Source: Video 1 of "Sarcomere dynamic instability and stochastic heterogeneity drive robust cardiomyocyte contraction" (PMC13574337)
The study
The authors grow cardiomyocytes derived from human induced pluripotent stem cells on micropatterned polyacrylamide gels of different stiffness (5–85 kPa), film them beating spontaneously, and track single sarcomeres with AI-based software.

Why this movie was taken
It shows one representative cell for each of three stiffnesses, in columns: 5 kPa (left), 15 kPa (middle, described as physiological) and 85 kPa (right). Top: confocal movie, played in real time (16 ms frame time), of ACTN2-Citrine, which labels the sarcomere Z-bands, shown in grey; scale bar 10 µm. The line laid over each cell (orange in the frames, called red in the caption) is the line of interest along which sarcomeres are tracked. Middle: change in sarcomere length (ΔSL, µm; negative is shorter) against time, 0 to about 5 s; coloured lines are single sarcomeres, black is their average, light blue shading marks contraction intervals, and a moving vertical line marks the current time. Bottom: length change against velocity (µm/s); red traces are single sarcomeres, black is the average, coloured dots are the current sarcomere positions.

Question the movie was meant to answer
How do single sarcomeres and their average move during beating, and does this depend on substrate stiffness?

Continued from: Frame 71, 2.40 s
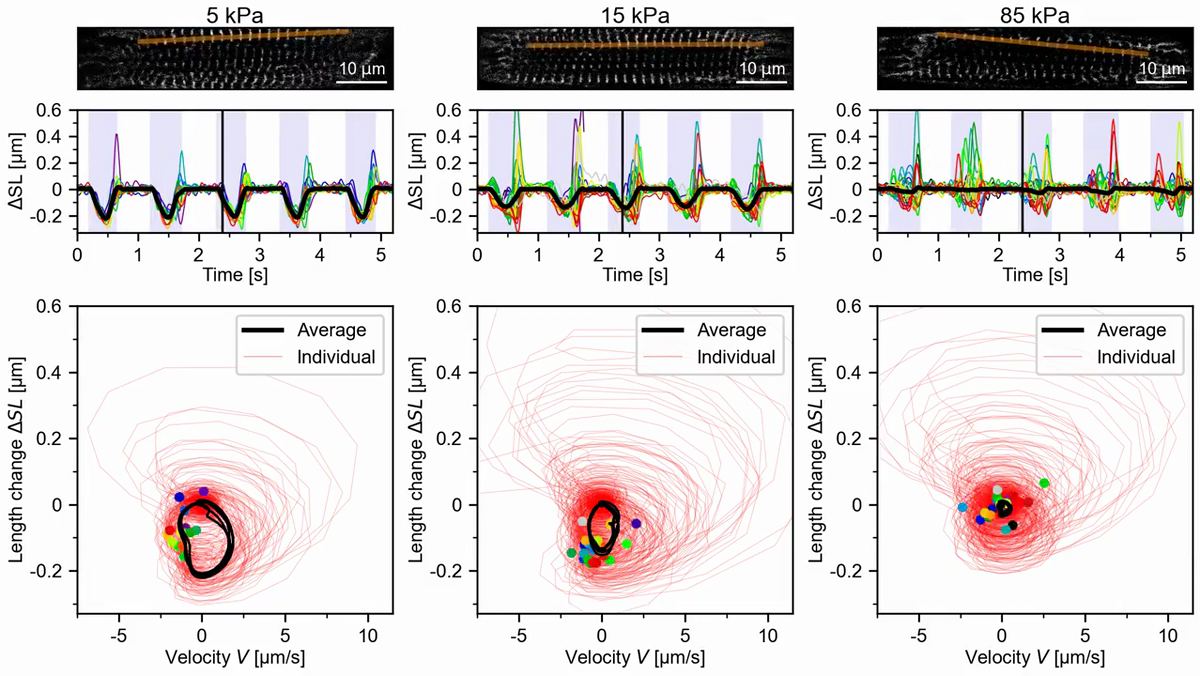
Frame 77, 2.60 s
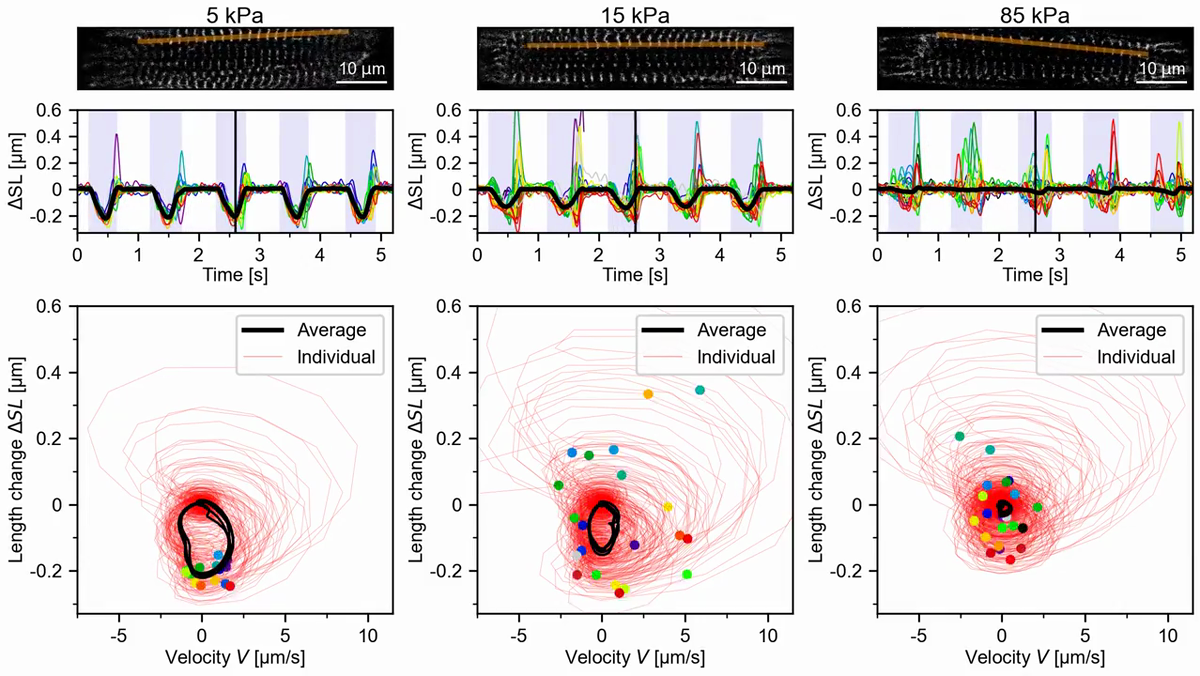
The sarcomeres on 15 kPa now give way in a cascade as the chain begins to relax. One reaches about 0.12 µm beyond rest at 2.50 s, then two more pass 0.1–0.2 µm. Two others follow at about 9 µm/s, going from at most 0.2 µm short at 2.53 s to nearly 0.35 µm stretched at 2.60 s. Meanwhile a few still deepen, to about 0.27 µm short. Lengthening nevertheless wins: the average has recovered from about 0.14 µm short near 2.45 s to about 0.04 µm. Fading activation is therefore probably part of the cascade, and each rupture lets still-attached neighbours shorten against a suddenly weaker partner.

On 5 kPa the early laggards catch up, and all stall together at 0.2–0.29 µm short near 2.57 s, then begin lengthening gently; none has yielded yet.

On 85 kPa yielders take turns: one peaks at 0.17 µm near 2.52 s, then two together at about 0.18 and 0.27 µm near 2.57 s, so the early yield comes later and smaller than in beat 2. It still appears about 0.15 s after onset, versus 0.3 s on 15 kPa, consistent with load building faster on the stiffer gel.

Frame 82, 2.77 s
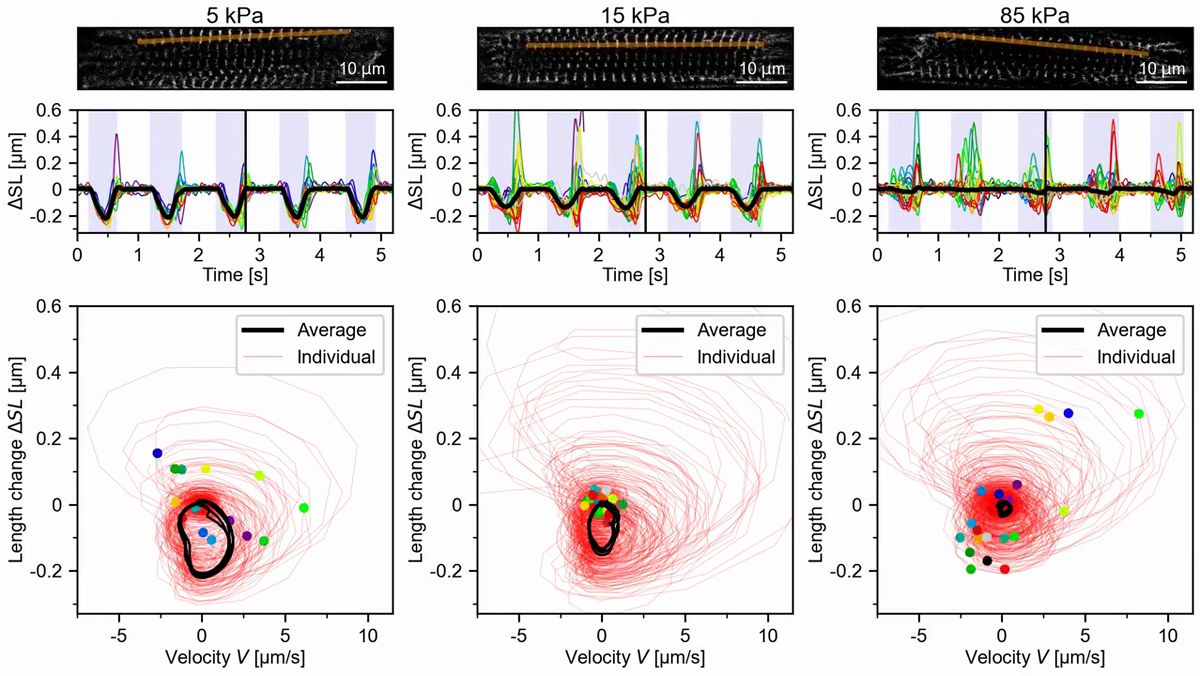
Relaxation finishes on 15 kPa, while the 85 kPa cell undergoes its largest yielding of this beat. There the chain first quiets: by 2.67 s the earlier yielders have recoiled and none is more than about 0.07 µm beyond rest. Then four sarcomeres give way almost together, at 4–6 µm/s by 2.74 s, and reach 0.26–0.29 µm by 2.77 s. Several others shorten at up to 2 µm/s, to 0.2 µm below rest. Titin recoil alone should not pull them that far below rest, so their myosin is probably still active. Late yields in this beat thus need not be smaller, as beat 2 had suggested.

On 5 kPa most sarcomeres lengthen at 2–5 µm/s, and one peaks near 0.19 µm beyond rest at 2.74 s. One holdout instead deepens to 0.3 µm short at 2.70 s, then releases at 5–6 µm/s, probably as its cross-bridges detach against stretched neighbours.

On 15 kPa the last yielder peaks near 0.32 µm at 2.67 s and recoils at 5 µm/s; all lie near rest by 2.77 s.

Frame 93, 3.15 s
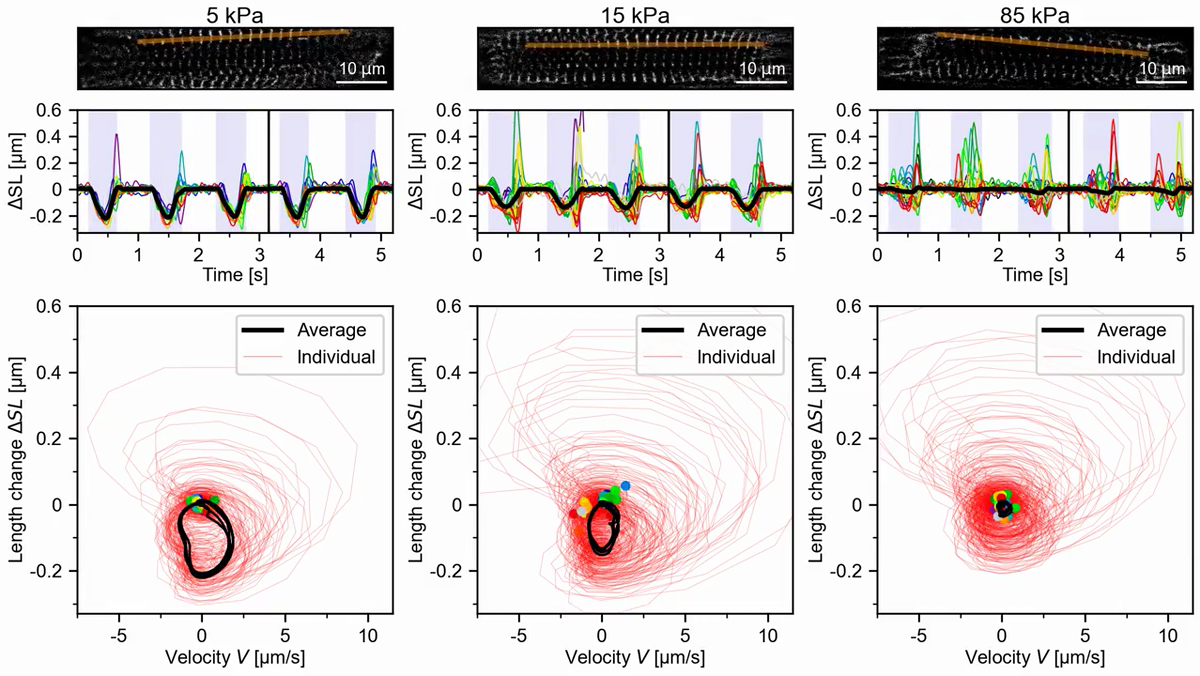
The 85 kPa chain completes its group yield and then relaxes as an exchange between its long and short sarcomeres. At 2.80 s the most stretched reach about 0.41 and 0.33 µm while several others are up to 0.18 µm short. At 2.84 s the group is recoiling, three at 4–5 µm/s and one still 0.22 µm stretched at over 7 µm/s, while short neighbours lengthen at 1–3 µm/s. By 2.91 s all lie within about 0.05 µm of rest. With total length nearly constant, each side's return makes room for the other. Stretched titin probably drives it as cross-bridges release in the short sarcomeres, and the lasting shortness ends here, as expected if their myosin had remained active until then.

On 5 kPa the last stretched sarcomere recoils and the chain rests by 2.91 s. All three cells then stay in diastole with only small scatter.

The 15 kPa cell begins beat 4 by 3.15 s, about 1 s after its last, keeping its lead. A few sarcomeres shorten at 1–2 µm/s while one is stretched to 0.06 µm beyond rest, so the staggered start recurs, probably from uneven early force.

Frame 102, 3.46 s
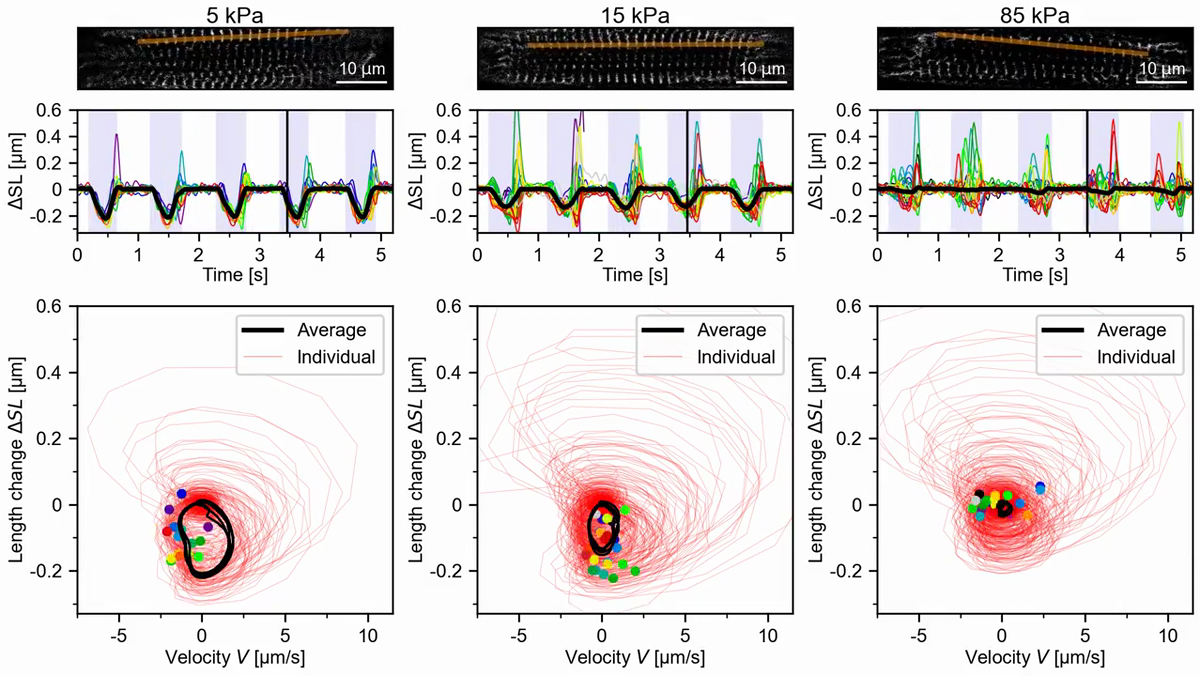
The fourth beat is at a different stage in each cell: 15 kPa nears peak shortening, 5 kPa is mid-contraction and 85 kPa has only just begun, trailing 5 kPa by about 0.06 s, much as in beat 3.

On 15 kPa the early and late starters trade places. Several mid-chain sarcomeres, the group that also lagged in earlier beats, are stretched by up to 0.06 µm at 3.22 s, when others are already 0.1 µm short, then shorten at 1–2 µm/s. By 3.46 s these late starters are among the shortest, at about 0.2 µm, while several early starters have stopped or begun lengthening. An early start therefore does not guarantee lasting dominance; probably late starters build force after early ones have used up their shortening, then pull them back out.

On 5 kPa one or two sarcomeres are first stretched by about 0.04 µm, but by 3.46 s nearly all shorten together at up to 2 µm/s. On 85 kPa lengths stay within about 0.05 µm of rest, yet velocities already split: some shorten at 1–2 µm/s while two lengthen at over 2 µm/s, so opposition appears from the start.

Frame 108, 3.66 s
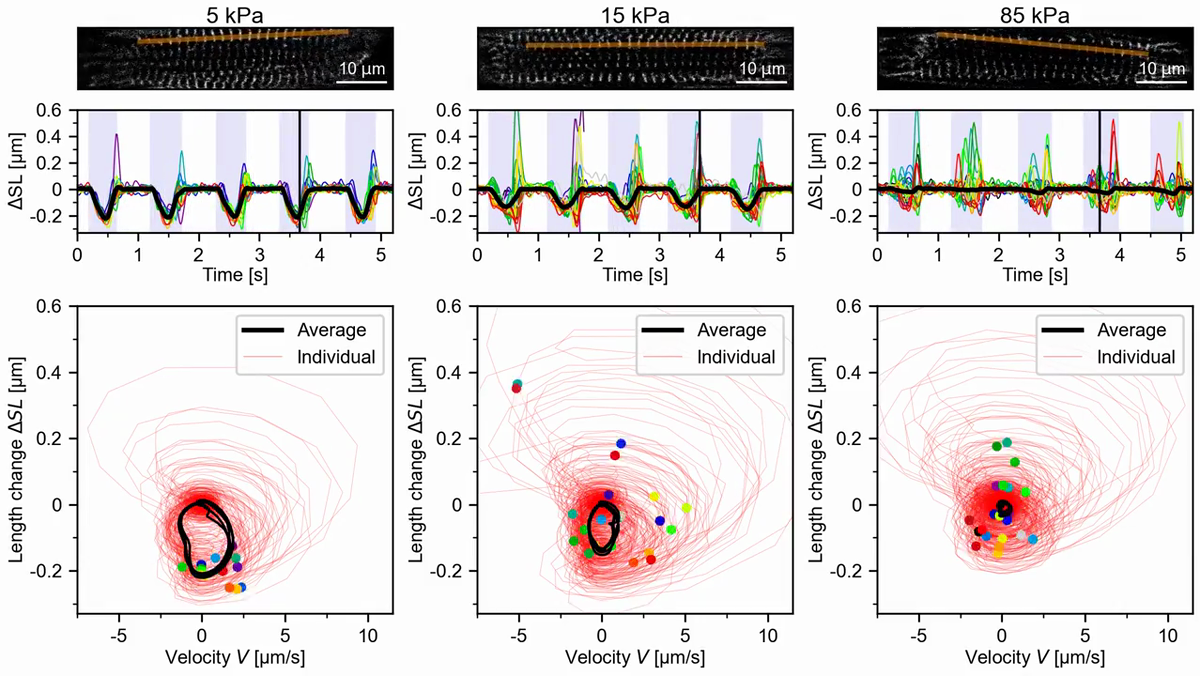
On 15 kPa the chain relaxes through successive yields while some sarcomeres still shorten: the average recovers from 0.13 µm short to almost rest during this stretch. One sarcomere peaks near 0.15 µm beyond rest at 3.56 s. Two others follow at about 10 µm/s, to roughly 0.4–0.5 µm, and by 3.66 s both recoil at 5 µm/s as the next pair reaches 0.15–0.18 µm. Meanwhile, several sarcomeres that were 0.2 µm short at 3.46 s lengthen to about rest by 3.56 s, then shorten again, some to 0.1–0.15 µm below rest. Titin recoil alone should not carry a sarcomere below rest, so their myosin has probably reattached once others took up the strain. Yielding thus need not end a sarcomere's activity.

On 5 kPa the sarcomeres shorten together to 0.2–0.29 µm by about 3.63 s, then begin lengthening at up to 2 µm/s, none yet overstretched.

On 85 kPa one sarcomere is already 0.11 µm stretched at 3.49 s, another 0.14 µm at 3.56 s, then a group of neighbours peaks near 0.13–0.19 µm at 3.66 s while others are up to 0.15 µm short. These exchanges again begin soon after onset, consistent with rapid loading on the stiff gel.

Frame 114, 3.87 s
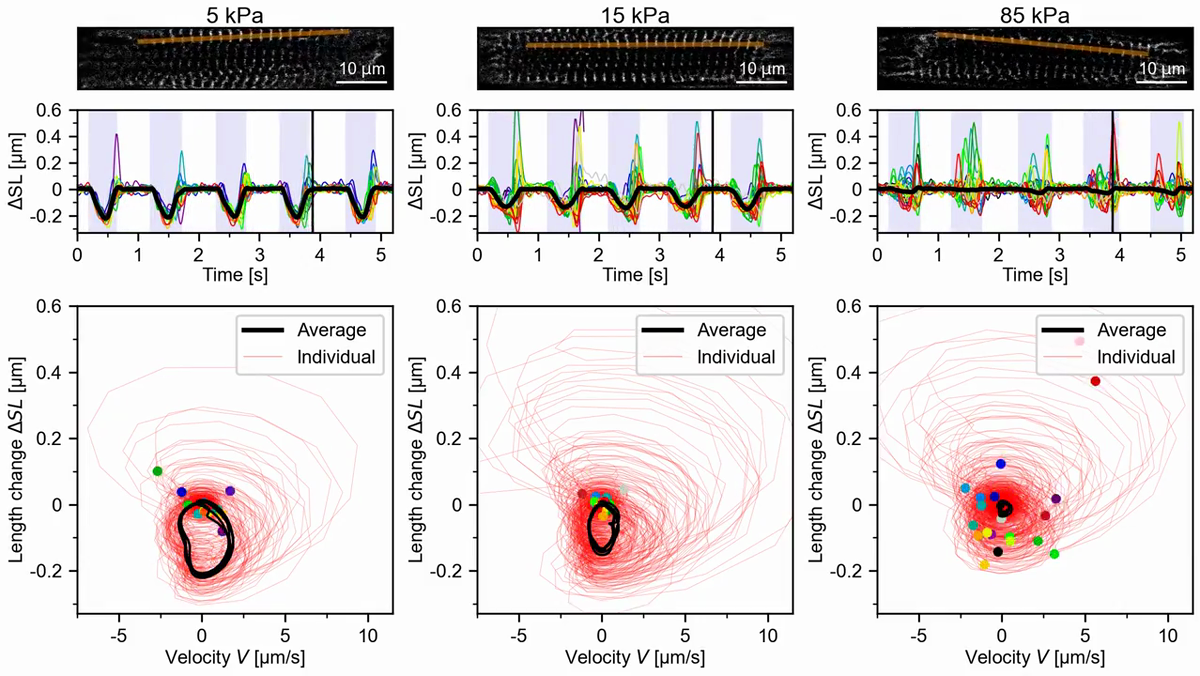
The 85 kPa chain makes its most violent yield of this beat, and the sarcomeres that fail are ones that had been winning. Two of the shortest, about 0.13–0.18 µm below rest at 3.77 s, lengthen at 4–6 µm/s by 3.80 s and 8–10 µm/s by 3.83 s, reaching about 0.37 and 0.49 µm beyond rest. Several others shorten meanwhile at 1–2.5 µm/s, some to 0.15–0.18 µm below rest, so many small shortenings pay for two large stretches. Deep shortening probably lowers force through filament overlap, so fading activation tips these sarcomeres into sudden cross-bridge rupture. Both lengthen together, so one misplaced shared Z-band could not explain it.

On 5 kPa one sarcomere peaks near 0.25 µm at 3.77 s and recoils at 4 µm/s; it is the main yielder of beat 2 again, so some sarcomeres do yield repeatedly. A second follows to 0.2 µm at 3.83 s, while a holdout releases from 0.29 µm short. Overstretch thus comes only during relaxation here.

On 15 kPa the stretched sarcomeres recoil as the short ones lengthen, and the chain rests by about 3.77 s.

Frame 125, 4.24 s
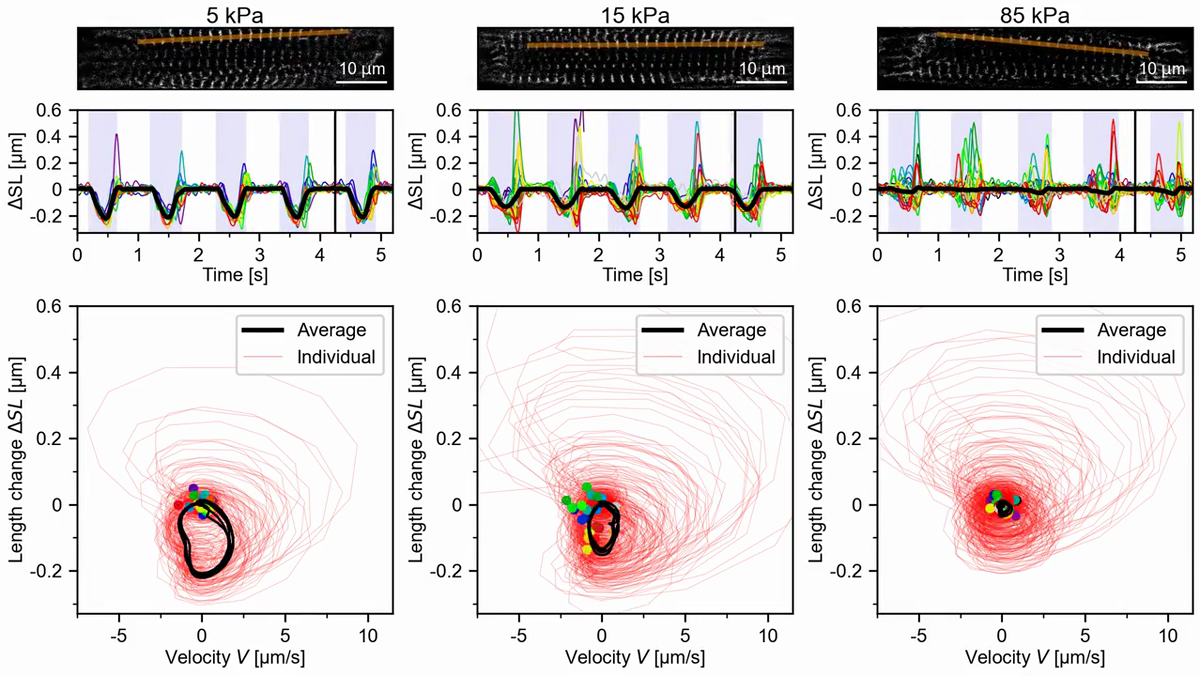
The 85 kPa chain passes its strain on once more, then collapses back to rest. At 3.94 s the two violently stretched sarcomeres, still 0.21 and 0.28 µm long, recoil at 6–7 µm/s while others have now yielded to about 0.14–0.23 µm; the longest of these were probably among those 0.1–0.15 µm short at 3.87 s. Several neighbours remain up to 0.16 µm short, yet by 4.00 s nearly all lie within about 0.05 µm of rest. Yielding was staggered but ended almost at once, so probably falling activation releases the remaining cross-bridges everywhere while stretched titin resets lengths. Even the near-0.5 µm stretch was reversible.

The 5 kPa chain rests from about 3.94 s, with only small scatter.

On 15 kPa, beat 5 begins near 4.15 s, again about 1 s after the last. Some sarcomeres are stretched to 0.07 µm at 4.18 s as others start shortening; by 4.24 s one early starter is 0.13 µm short and the late ones follow at 1–2 µm/s, so uneven early force recurs.

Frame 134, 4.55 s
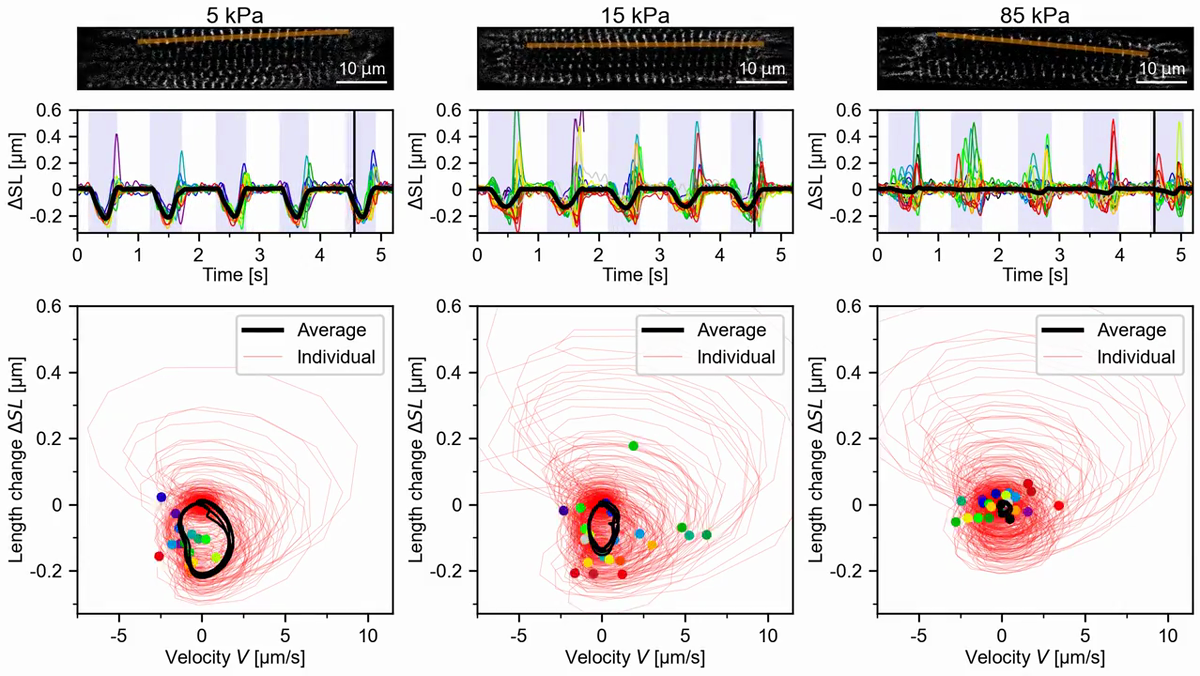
On 15 kPa the sarcomeres that have shortened most now begin to fail, much as on 85 kPa in beat 4. The late starters catch up at up to 3 µm/s by 4.35 s, and the chain is pulling almost entirely together near 4.38 s. Some reach 0.23 µm short by 4.45 s. One sarcomere then yields at 6 µm/s, reaching 0.18 µm beyond rest by 4.55 s, while three more, probably including the shortest pair at 4.52 s, lengthen at 5–6 µm/s. Others remain 0.21 µm short, one still shortening at over 1 µm/s, so activation has not ended everywhere. Reduced force at short length probably makes deep shorteners vulnerable to still-active neighbours.

The 5 kPa chain starts near 4.42 s and mostly shortens together; one laggard, stretched to 0.07 µm at 4.52 s, now joins at 2.5 µm/s. On 85 kPa, just after onset, lengths stay within about 0.06 µm of rest, but some sarcomeres shorten at 2–3 µm/s as one lengthens above 3 µm/s: opposition again starts immediately.

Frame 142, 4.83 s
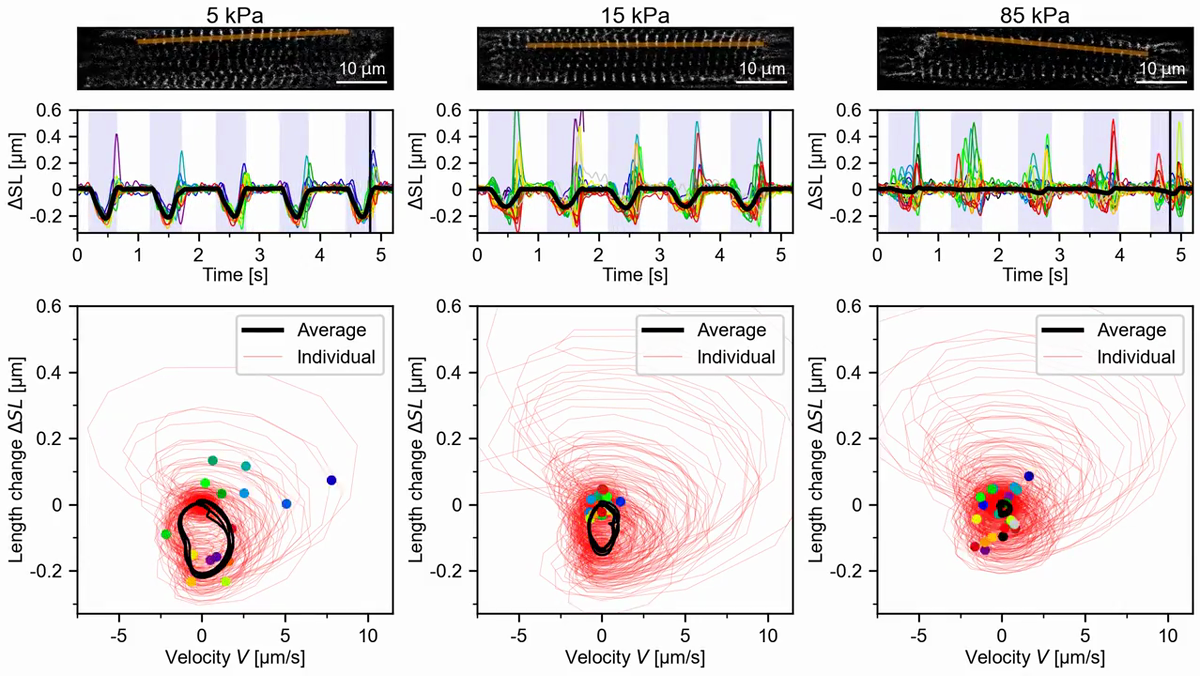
On 85 kPa the sarcomeres swap roles within one contraction, with almost no change in average length. One yields at about 5 µm/s and is 0.23 µm stretched and already recoiling at 4.66 s, while neighbours are about 0.1 µm short. By 4.79 s several of those neighbours are slightly stretched, and by 4.83 s some earlier yielders, or sarcomeres next to them, are 0.1–0.14 µm short. Titin recoil ends near rest, so myosin has probably reattached in them, as proposed for 15 kPa in beat 4.

On 15 kPa the cascade ends the contraction: one yielder reaches at least 0.37 µm and recoils by 4.66 s, others follow to about 0.2 µm, and the last deeply short sarcomere releases at 5–6 µm/s. All lie near rest by 4.79 s.

On 5 kPa the sarcomeres stall together, 0.15–0.26 µm short, until about 4.72 s. Only then does relaxation split them: several reach 0.06–0.13 µm beyond rest and one yields at 8 µm/s, while holdouts remain 0.23 µm short.

